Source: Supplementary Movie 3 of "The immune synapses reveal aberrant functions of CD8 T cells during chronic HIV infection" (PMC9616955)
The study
The authors place CD8 T cells from the blood of people with and without HIV on glass-supported planar lipid bilayers that mimic a target cell surface, and compare the contact interfaces the cells make. The bilayer carries fluorescent anti-CD3 antibody, which binds the T-cell receptor/CD3 complex, and fluorescent ICAM-1, the ligand of the T-cell integrin LFA-1.

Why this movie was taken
It is one of a set of example movies of single polyclonal CD8 T cells meeting the bilayer. The donor's infection status is not stated for this cell. Single panel, confocal overlay at the bilayer: anti-CD3 (Alexa Fluor 488) is green, ICAM-1 (Cy5) is blue, and the interference reflection (IRM) image is red; in IRM, close cell-bilayer contact appears dark on a lighter background. The labelled molecules are in the bilayer. One image every 2 min for 30 min (16 frames), 37 °C, 60x objective. No clock or scale bar is visible in the first and last frames.

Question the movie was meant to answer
How do the anti-CD3 signal, the ICAM-1 signal and the contact area at the interface behave over time?

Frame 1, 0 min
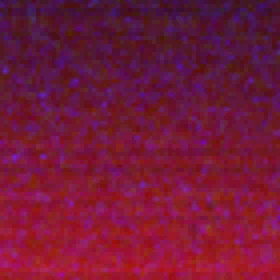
A CD8 T cell is meeting a minimal imitation of a target cell: a fluid lipid bilayer in which anti-CD3 antibody and ICAM-1 can drift sideways until something binds them. The antibody engages the receptor complex directly, bypassing peptide-MHC recognition, so any polyclonal CD8 cell can be triggered. In other T cells on such bilayers, CD3 signalling activates LFA-1, which grips ICAM-1, while actin spreads the cell and carries engaged receptors inward. The usual result is a central receptor cluster inside an adhesion ring, which helps hold the contact while lytic granules are delivered. Because the labels sit in the bilayer, local brightening would report ligand gathered by the cell's receptors, and interference reflection independently reports how closely its membrane approaches.

The cell already sits over the bilayer but barely touches it. Companion bright-field images of the same cell show its rounded body here, and two small, faint dark spots in the reflection signal lie beneath it, so they are probably its first light touches rather than debris. Nothing has been gathered yet: ICAM-1 is in fine specks, anti-CD3 has not accumulated, and no cell-sized dark footprint is present. The broad shading across the field is probably uneven background.

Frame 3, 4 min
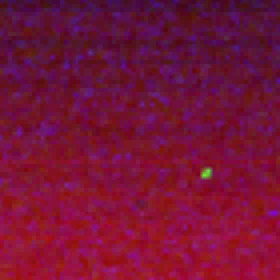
The T cell has made its first lasting contact and is holding it at the end of a thin process. Anti-CD3 is now concentrated in one compact, bright patch that was absent at 2 min, so it formed within a single sampling interval. At 2 min the companion bright-field images put the cell body over this place, with faint dark contacts beneath it; by 4 min the body has moved off by a little over its own width and a faint strand runs back toward the patch. Probably the membrane touched down, CD3 trapped mobile antibody there, and the body moved on while that site stayed fixed, drawing out a tether like the rear process (uropod) of a migrating T cell.

Receptor engagement comes before visible LFA-1 adhesion here. ICAM-1 shows no ring or enrichment around the patch, and the reflection signal is only slightly darker at it, so the cell has not spread. The body itself makes another small dark contact that gathers no anti-CD3, so brief touching alone does not suffice.

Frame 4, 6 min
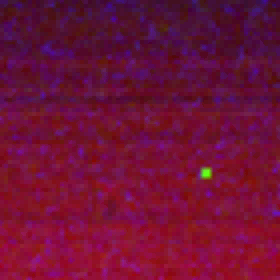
The T cell is keeping hold of this site and gathering more antibody there while its body drifts farther away. In the companion bright-field images a straight, thin process now runs from the body to a bright tip lying on the anti-CD3 patch, so the patch marks the foot of a tether and not a stray antibody aggregate. The patch has not moved, but its signal has risen by about two fifths and it has widened slightly. Bilayer antibody that diffuses in is probably captured by CD3 faster than it escapes, and receptors drifting through the cell's own membrane could add binding sites. The brightest core is at the display limit, so the true gain could be larger.

The contact stays tiny. The reflection signal shows a small dark spot at the foot, about a hundredth of the cell body's area, and another brief contact beneath the body, but no cell-sized footprint. ICAM-1 remains in scattered, shifting specks with no ring around the patch, so the attachment shows no sign of LFA-1 collecting ligand.

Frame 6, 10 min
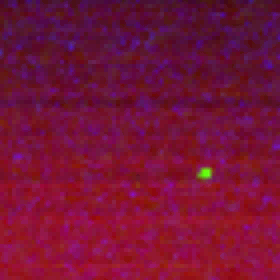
The tether stays anchored while the cell body swings about it. By 8 min the companion bright-field images show the body nearly two body widths from the anti-CD3 cluster, joined to it by a wavy strand; by 10 min the body has come back to about one width away and the strand has slackened into a loop. The cluster hardly moves through this, so CD3 bound to bilayer antibody probably resists the cell's movement. It also keeps growing slowly: over these four minutes its signal and area each rise by about a quarter, so capture of antibody continues even though its outline fluctuates from frame to frame.

The dark contact that deepens at 8 min and has gone by 10 min lies beneath the cell body. The cell therefore pressed on the bilayer there and let go, without gathering anti-CD3. At the cluster the reflection signal is darker than before but covers only about a fiftieth of the cell body's area. ICAM-1 still forms no ring, so the steps that would turn receptor binding into a spread synapse have not appeared.

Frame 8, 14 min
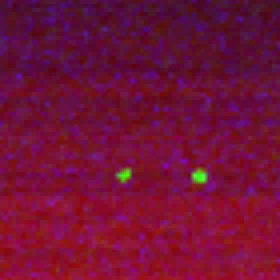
The cell now plants a second foot. At 12 min a new anti-CD3 cluster appears as a short streak against a dark contact beneath the cell body, while the old tether still runs to the first cluster. By 14 min the companion bright-field images show the body moved away from both, with a thin process to the new cluster and a short stub toward the old one. One cell therefore owns both sites. Close contact that this time captured receptors has been left behind as an anchor when the body moved, probably as the first one was, and the streak has become a broader patch.

The clusters then approach each other, each travelling a similar distance and together closing about a fifth of a gap that began at nearly one and a half body widths. Actin flow carries receptor clusters inward on bilayers where anti-CD3 is the only link [PMC2912367]; here it, or tension in the processes, may be pulling them. The older cluster keeps growing, and each now has its own small dark contact. ICAM-1 around them stays within its normal scatter, so LFA-1 has not measurably begun to collect ligand.

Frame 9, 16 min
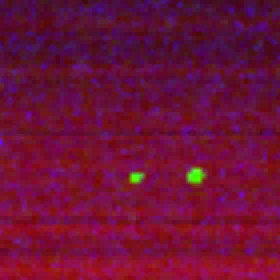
The cell draws its two feet closer together, which favours directed transport over random drift. The newer cluster does most of the travelling, covering roughly three times the distance of the older one and closing about a fifth of the gap, while it tightens slightly. In the companion bright-field images the body now sits over the newer cluster with its edge, and a curved, thicker process reaches the older one. Pulling within this process, by actin flow or by cortical tension, would bring the newer cluster toward the older, which is larger and probably more firmly held.

The older cluster has gained about a third in signal and area and become rounder, so it is probably still capturing antibody. The reflection signal darkens under both clusters, most under the older, so the membrane is brought close where receptors are engaged and nowhere else that can be seen. These two small contacts together are well under a tenth of the cell body's area. ICAM-1 shows no enrichment around either and is, if anything, a little lower within the older one.

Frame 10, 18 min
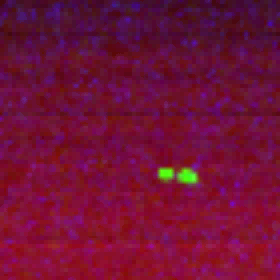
The two feet are brought together faster, as expected if the cell is actively hauling in engaged CD3. They close nearly two thirds of the remaining gap, compared with about a fifth in the previous interval, and the newer cluster still covers over three times the older one's distance, so the older site is probably more firmly held. In the companion bright-field images both lie along a broad extension at one side of the cell body. At two-minute sampling, I am inferring that the newer patch is the same one relocated.

Neither cluster has been lost in transit. Both have grown, and their combined signal is up by about a quarter, so capture continues while they move. The older one has stretched into an uneven oval, perhaps from pulling or from receptors added at its edge. They remain separate, and each keeps a dark contact of its own in the reflection signal; one more faint dark spot lies under a lobe the cell has put out elsewhere, with no anti-CD3. ICAM-1 beside the clusters resembles that in the rest of the field, so no adhesion ring is being built.

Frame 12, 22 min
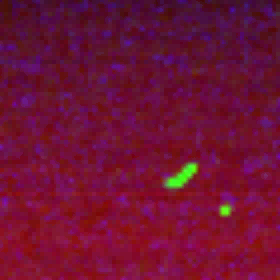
The two receptor clusters have joined, completing the inward haul. By 20 min a single rounded patch sits nearer the older site, at the end of a stout process from the cell body. It covers less area than the pair did, so the receptors were probably packed together, although some antibody could have been lost. The reflection signal is clearly darker beneath it than under either cluster before, so fusion goes with closer membrane contact. By 22 min the patch is a bent bar over half a body width long, with an equally stretched dark contact under it. The anchored membrane itself has probably been pulled out of shape while the body stays tethered beside it.

A third anti-CD3 cluster appears at 20 min, faint, at the near side of the body. A separate dark contact beneath the body, farther out, gathers none. By 22 min the third cluster is brighter, lies under the body with a small dark contact of its own, and if it is the same cluster has moved slightly away from the merged one. The cell is probably planting another foot. ICAM-1 around the clusters stays within its normal scatter.

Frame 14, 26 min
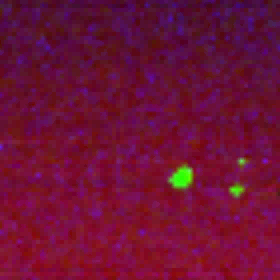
The merged receptor cluster has pulled itself back together, so the stretch at 22 min was temporary, and it holds the cell while the body makes a large swing. Between 22 and 24 min the companion bright-field images show the body moving about one and a half body widths, yet the bent bar becomes a compact oval over nearly the same spot, its dark contact compacting with it. The body stays joined to it by a thick process and to the third cluster by a thinner one; by 26 min it has swung back partly out of view with the main process drawn out straight. Crawling is unlikely, because the main foot does not move; actin or membrane tension around a held contact could gather the receptors.

The body keeps making new contacts. At 24 min a dark patch lies beneath it with a faint fourth cluster at one end; by 26 min the patch has gone and a brighter cluster, probably the same one, lies closer to the third. The third shifts sideways and turns ragged, getting no closer to the merged one. ICAM-1 forms no ring and reads slightly lower within the main cluster, so the attachment shows no gathered LFA-1 ligand.

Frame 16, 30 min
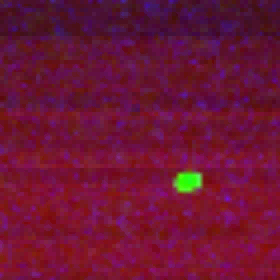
The cell has repeated its inward haul and ends anchored by one foot. By 28 min the two outlying clusters have given way to one elongated patch more than halfway to the main cluster, its narrow end pointing toward it, and the companion bright-field images show the body back over the pair and blurred, as if raised above the bilayer. The outlying pair probably fused on the way, though one may have been lost. By 30 min only one compact cluster remains. It has shifted slightly toward the arrivals and covers less area than the two did at 28 min, so receptors were packed together or some antibody was lost. The body has swung away again, joined to it by a thick, uropod-like process.

The transport that seemed selective at 22 and 26 min was only delayed. The final cluster sits on the darkest contact of the movie, closely matching it in outline but only about an eighth of the cell body's area; one further faint touch beneath the distant body gathers no anti-CD3. ICAM-1 forms no ring. Receptors are centralised in a small focal contact, without visible LFA-1 adhesion or spreading.

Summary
A single CD8 T cell anchors itself to the bilayer through small CD3-rich feet, not by spreading into a synapse. Companion bright-field images of the same cell show its body swinging about on thin processes that end on the anti-CD3 clusters. At 0 min the cell only touched the bilayer lightly. A compact cluster formed by 4 min as the body moved off, stayed anchored, and grew steadily. A second appeared beneath the body by 12 min, approached the first from 14 min, and had merged with it by 20 min. The merged cluster stretched into a bent bar at 22 min and was compact again by 24 min. A third cluster at 20 min and a fourth at 24 min stayed apart until 26 min, then reached the main one, leaving a single cluster at 30 min. Actin flow or membrane tension probably pulled them together, but neither is labelled. In other T cells actin flow centralises CD3 clusters even where anti-CD3 is the only link to the bilayer [PMC2912367].

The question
Anti-CD3 goes from no cluster (0 min) to one (4 min), then separate clusters (12 to 18 and 20 to 28 min), and finally one centralised cluster. Its summed signal ends at least sevenfold above the 4 min value; saturation hides the true gain. ICAM-1 stays in scattered specks with no ring or enrichment. Within the large clusters it reads up to about a third lower than its surroundings, which may be exclusion or an effect of the overlay. Contact area can be followed: the dark reflection spots under the clusters grow from about a hundredth of the cell body's area at 6 min to about an eighth at 30 min, deepening as they grow, so lasting close contact and the anti-CD3 clusters coincide. In the paper's mature-synapse movie, by contrast, the dark footprint exceeds the cell body's outline and ICAM-1 is two to three times above background, so a comparable spread or ring would have been seen here.

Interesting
Receptors centralise without a visible adhesion ring, and the cell still holds on for 26 min. CD3-antibody binding may supply most of the grip, or LFA-1 may contribute below detection. I am confident in the pattern, less in its cause. LFA-1 blockade would test the grip, and an actin inhibitor whether transport is active.

Transient dark spots lie beneath the cell body, so they are brief touches. Clusters arise against such contacts at 12 and 24 min, while those at 0, 4 and 8 min gather nothing that lasts. What makes a touch capture receptors is unknown; imaging every few seconds with labelled actin and calcium could show it.

The main foot stays put while the body swings up to about one and a half body widths in two minutes. The bent bar at 22 min suggests that tether tension deforms the contact, which is a guess. Traction measurements or acute myosin inhibition would test it.

